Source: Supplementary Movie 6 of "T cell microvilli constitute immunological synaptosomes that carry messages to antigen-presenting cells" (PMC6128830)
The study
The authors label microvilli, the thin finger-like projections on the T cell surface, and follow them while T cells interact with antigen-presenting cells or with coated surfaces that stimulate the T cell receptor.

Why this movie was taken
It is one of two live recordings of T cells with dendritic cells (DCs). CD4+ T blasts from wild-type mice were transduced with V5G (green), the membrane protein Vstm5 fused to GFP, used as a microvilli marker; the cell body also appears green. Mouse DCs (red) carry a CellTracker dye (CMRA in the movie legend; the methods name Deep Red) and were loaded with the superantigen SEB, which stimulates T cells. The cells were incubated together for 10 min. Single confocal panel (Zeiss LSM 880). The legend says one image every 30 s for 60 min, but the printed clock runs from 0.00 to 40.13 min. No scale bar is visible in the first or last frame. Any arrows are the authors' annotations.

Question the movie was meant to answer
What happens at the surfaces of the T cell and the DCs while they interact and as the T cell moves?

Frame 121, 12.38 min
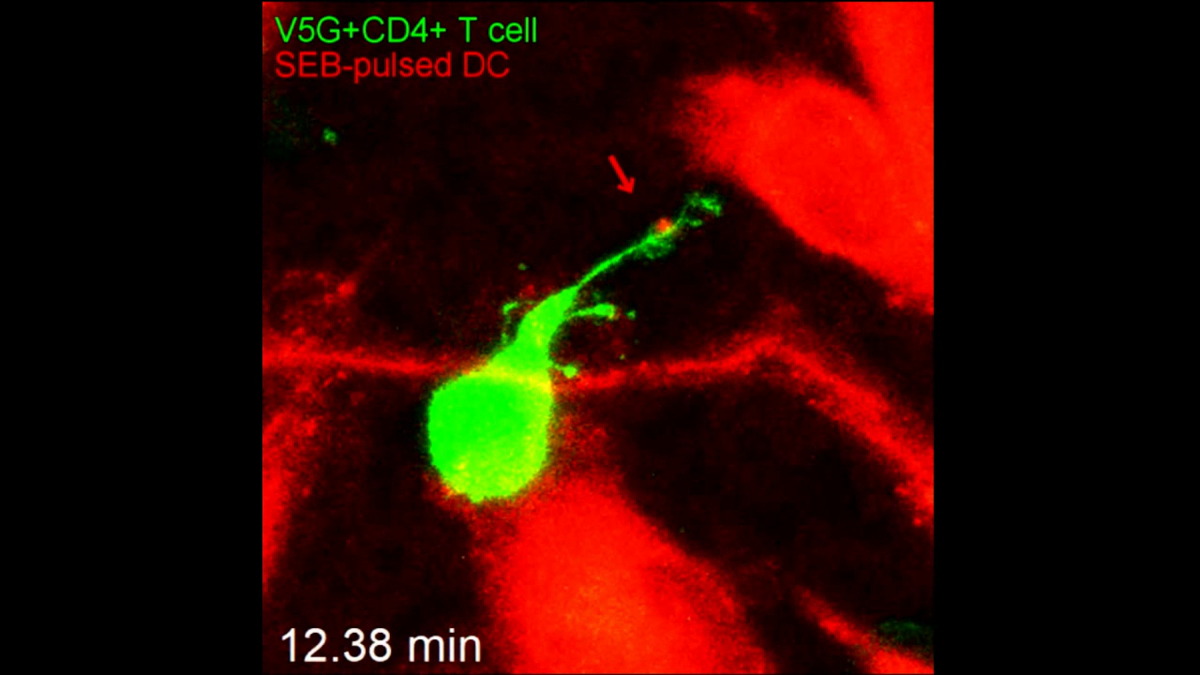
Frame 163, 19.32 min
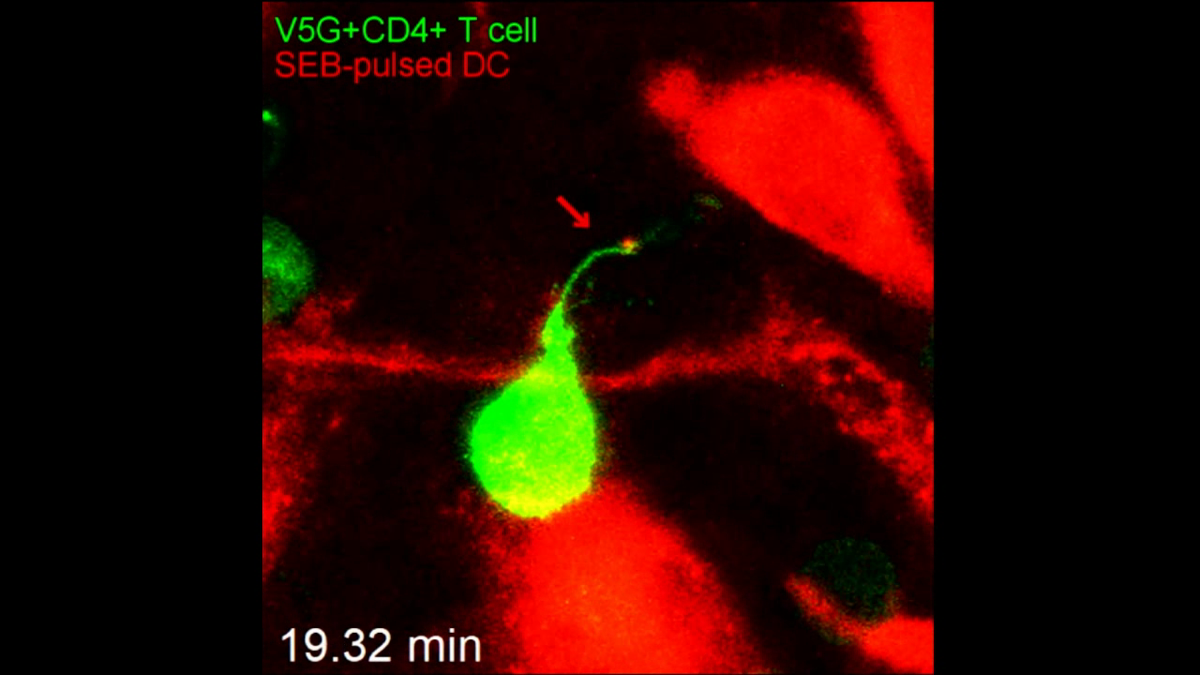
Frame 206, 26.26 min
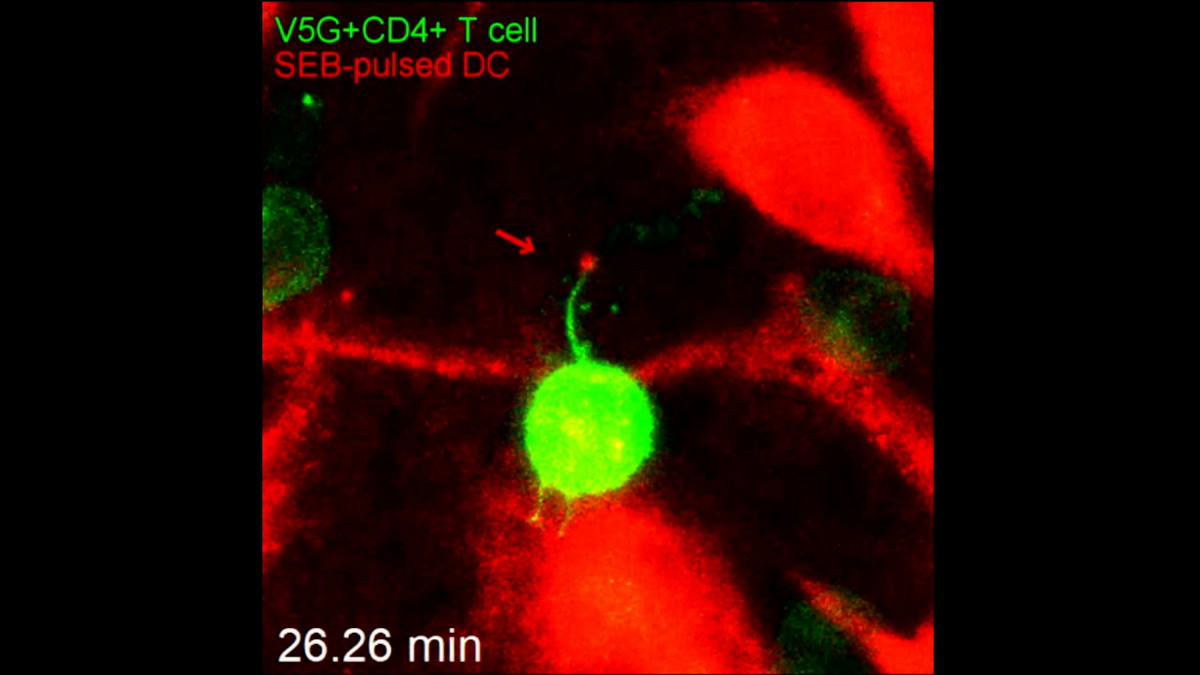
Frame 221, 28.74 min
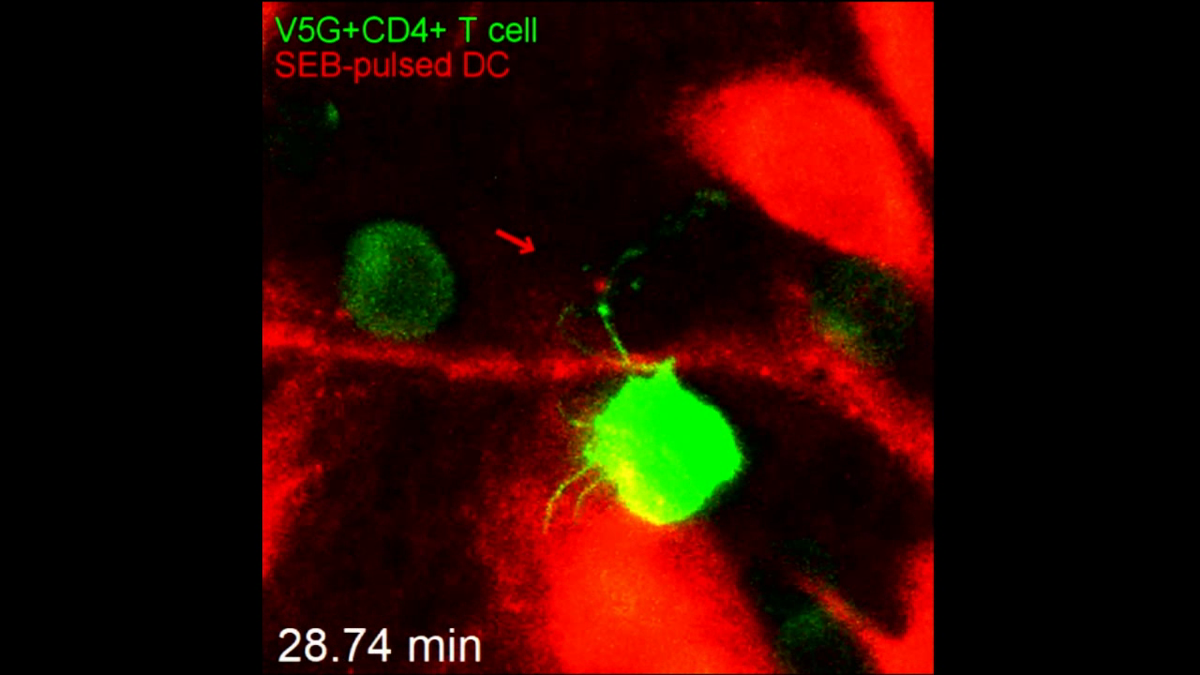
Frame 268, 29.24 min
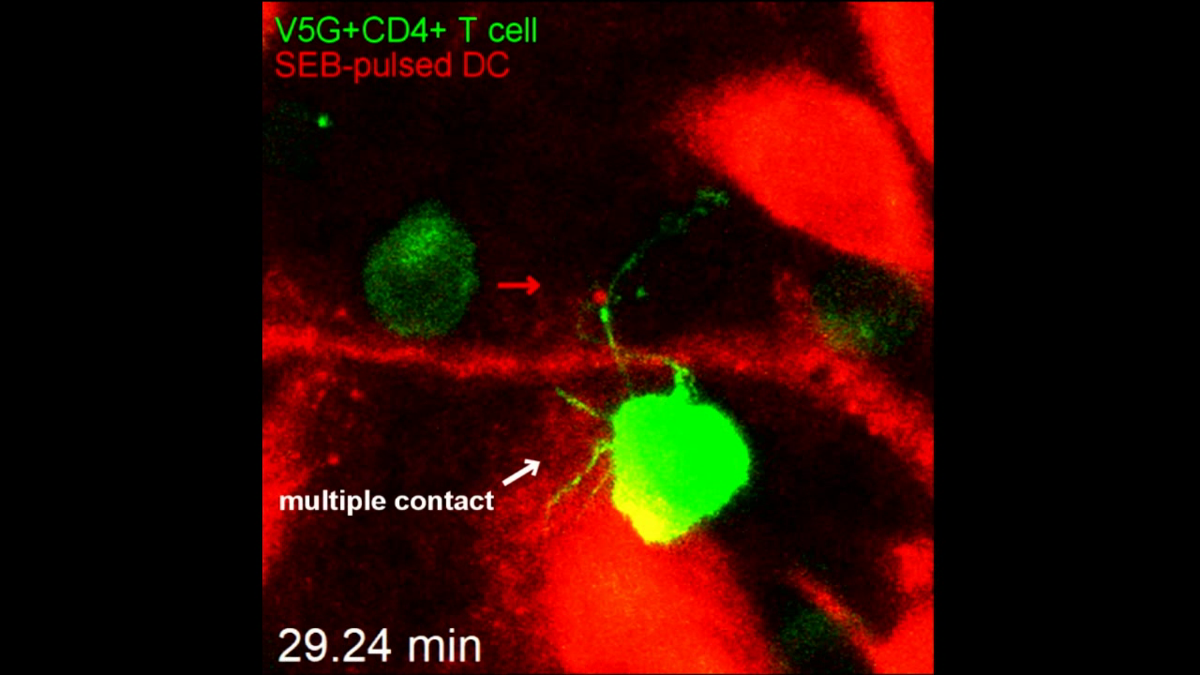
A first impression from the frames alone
DC-dyed particle stays on the T cell's thread for about 30 min and becomes paired with a V5G bead. Seen: DC dye appears at about 9.41 min as two specks on the tail, away from the first DC. It becomes one compact particle, moves as the thread moves, and stays to the end. From about 30.7 min it is a tight doublet with a V5G bead. The bead is on the body side at 28.74-29.24 min, but at 38.65-40.13 min it caps the outer end with the DC particle beneath it. Known: cytosolic dyes pass poorly in trogocytosis, so a particle this bright probably encloses cytoplasm. Inference: a cytoplasm-containing DC fragment may be bound by microvillar membrane and turn with it as the thread folds, making a mixed T cell/DC particle. Its release from a DC was not seen, so debris that stuck, or a fragment taken up before filming, remains possible.

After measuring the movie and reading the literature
Dendritic-cell particle pairs with a T-cell membrane bead
In one T cell, two specks carrying dendritic-cell dye appear on its trailing thread, become one particle, and about 20 minutes later come to lie against a T-cell membrane bead; the two stay together and change places over the last 10 minutes.

What cannot be tested here comes first: these files have one plane, no DC membrane label, no electron microscopy and no debris or no-SEB control. Attachment, contents and origin of the particle therefore stay open. What follows is one pair, on one T cell, in one movie.

The T cell pulls away from its first dendritic cell and leaves a V5G-positive thread between them. At 9.41 min two specks of DC dye are on it; one interval earlier there are none. By 10.9 min there is one compact particle, though its brightness is less than the sum of the two. It is present at every later timepoint and moves 107 px, about 0.8 cell widths, towards the T cell, while the outer remnant drifts only about 13 px, roughly the opposite way. Most frames are repeats, and frames 225-267 are an out-of-order still.

A separate V5G bead is then seen lower on the thread, and the gap falls from 40-66 px to 4-8 px between about 27 and 30 min. From there the two stay within 10.5 px in 22 of 22 timepoints. Following each colour without reference to the other gives the same pair in 22 of 22 at two search radii, but loses the bead at a smaller one. Their order reverses: bead on the body side, overlap at 33-35 min, then beside, then on the outer side. The smooth change of angle rules out a fixed colour offset. The outer link fades in the same period. A joined pair swinging at a free end fits, but one body passing over another on a curled thread is not excluded, and a nearby loose bead moves partly in step too.

Cytosolic dyes pass poorly in trogocytosis, so a bright CellTracker particle probably contains some cytoplasm; debris would too. Movie 5 weakens the case for tearing by the T cell: DC-dyed specks lie beside a DC with no T cell touching. It also has a DC-dyed spot within a T cell's outline, of unclear cause, but no doublet. I now hold a torn fragment and adhering debris equally likely. The authors' word 'detaching' is not shown in the movie.

The paper reports the particle and its travel, and Fig. 4b(ii) shows the bead beside it. In the passages, Fig. 5 and supplements examined I found no statement on the bead's approach, the lasting pair or the turn. This is a modest addition to a known transfer; a mixed two-cell particle remains a hypothesis.

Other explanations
Source of the particle:
(a) Fragment pulled from a DC by the T cell, now or before filming: about 45%. For: DC dye, and the tail had just left the first DC. Against: release not recorded; both specks were already away from the DC when first seen.
(b) Debris, or a particle a DC shed by itself, that stuck: about 45%. For: abrupt arrival in one interval; faint red ring with specks nearby at frames 117-154; DC-dyed specks beside a DC without a T cell in Movie 5. Against: no bright free particle seen approaching.
(c) Tip of a DC process or out-of-plane DC: about 10%. Against: compact, isolated, travels 107 px, turns with the bead.

The pairing:
(d) Side by side on one thread without attachment: about 35%. Against: 22 of 22 timepoints close, continuing after the outer link fades. Not excluded.
(e) Bead grew at the particle: about 5%. Against: a bright bead was seen 25-66 px away first; summed green 14,100 at frame 270 and 14,200 at the end. Against my reading: dips to 8,500 between, so conservation is not shown.
(f) Bleed-through or fixed colour offset: under 3%. Nearby green beads have no red partner and the direction turns.
(g) Splice: excluded for the order of events after removing frames 225-267.

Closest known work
Nearest: PMC6128830 (source, opened): same particle, movie and transfer. Left as new: a described approach of a V5G bead, lasting pair and change of places, in one example; the bead beside the particle is already visible in Fig. 4b(ii).
PMC6682677 (opened): same group's review; little is known on whether DC microvilli can be disconnected and transferred to T cells, called plausible. No two-colour particle in passages read.
PMC2806835 (opened): T and B cells took up APC plasma-membrane proteins, not cytosolic, nuclear or organelle ones; calcein, CMTMR and CFSE transferred very poorly. Bulk assay; makes a bright CellTracker particle unlike pure membrane transfer.
PMC10765531 (opened): activated T cells acquire tumour-cell cytoplasm by contact; different donor, no thread or outside doublet in passages read.
PMC10205730 (opened): V5G particles from rear protrusions, T cell to DC direction.
PMC10806406 (opened): review; no DC-T mixed particle in passages found.
PMC9950420 (abstract only): retraction-fibre beads form as local swellings; could explain the V5G bead.

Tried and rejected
A check tracking used wrong seeds and followed the authors' arrow; discarded. A check lost the particle at frames 156-205; re-measured in a check. The first red-green correlation tied the green search to red; replaced by independent tracking, which held at 36 and 42 px but failed at 30 px. The earlier statement of a tip shift of at most 6 px covered only frames 190 on; over 115-270 it is about 13 px. The claim that Movie 5 has no compact red spots was wrong and is withdrawn. Brightness conservation at merging fails. Microns are not given, since the 2 um bar in Fig. 4b(ii) seems too short (inference). The speck detector gives no usable rate in Movie 5.

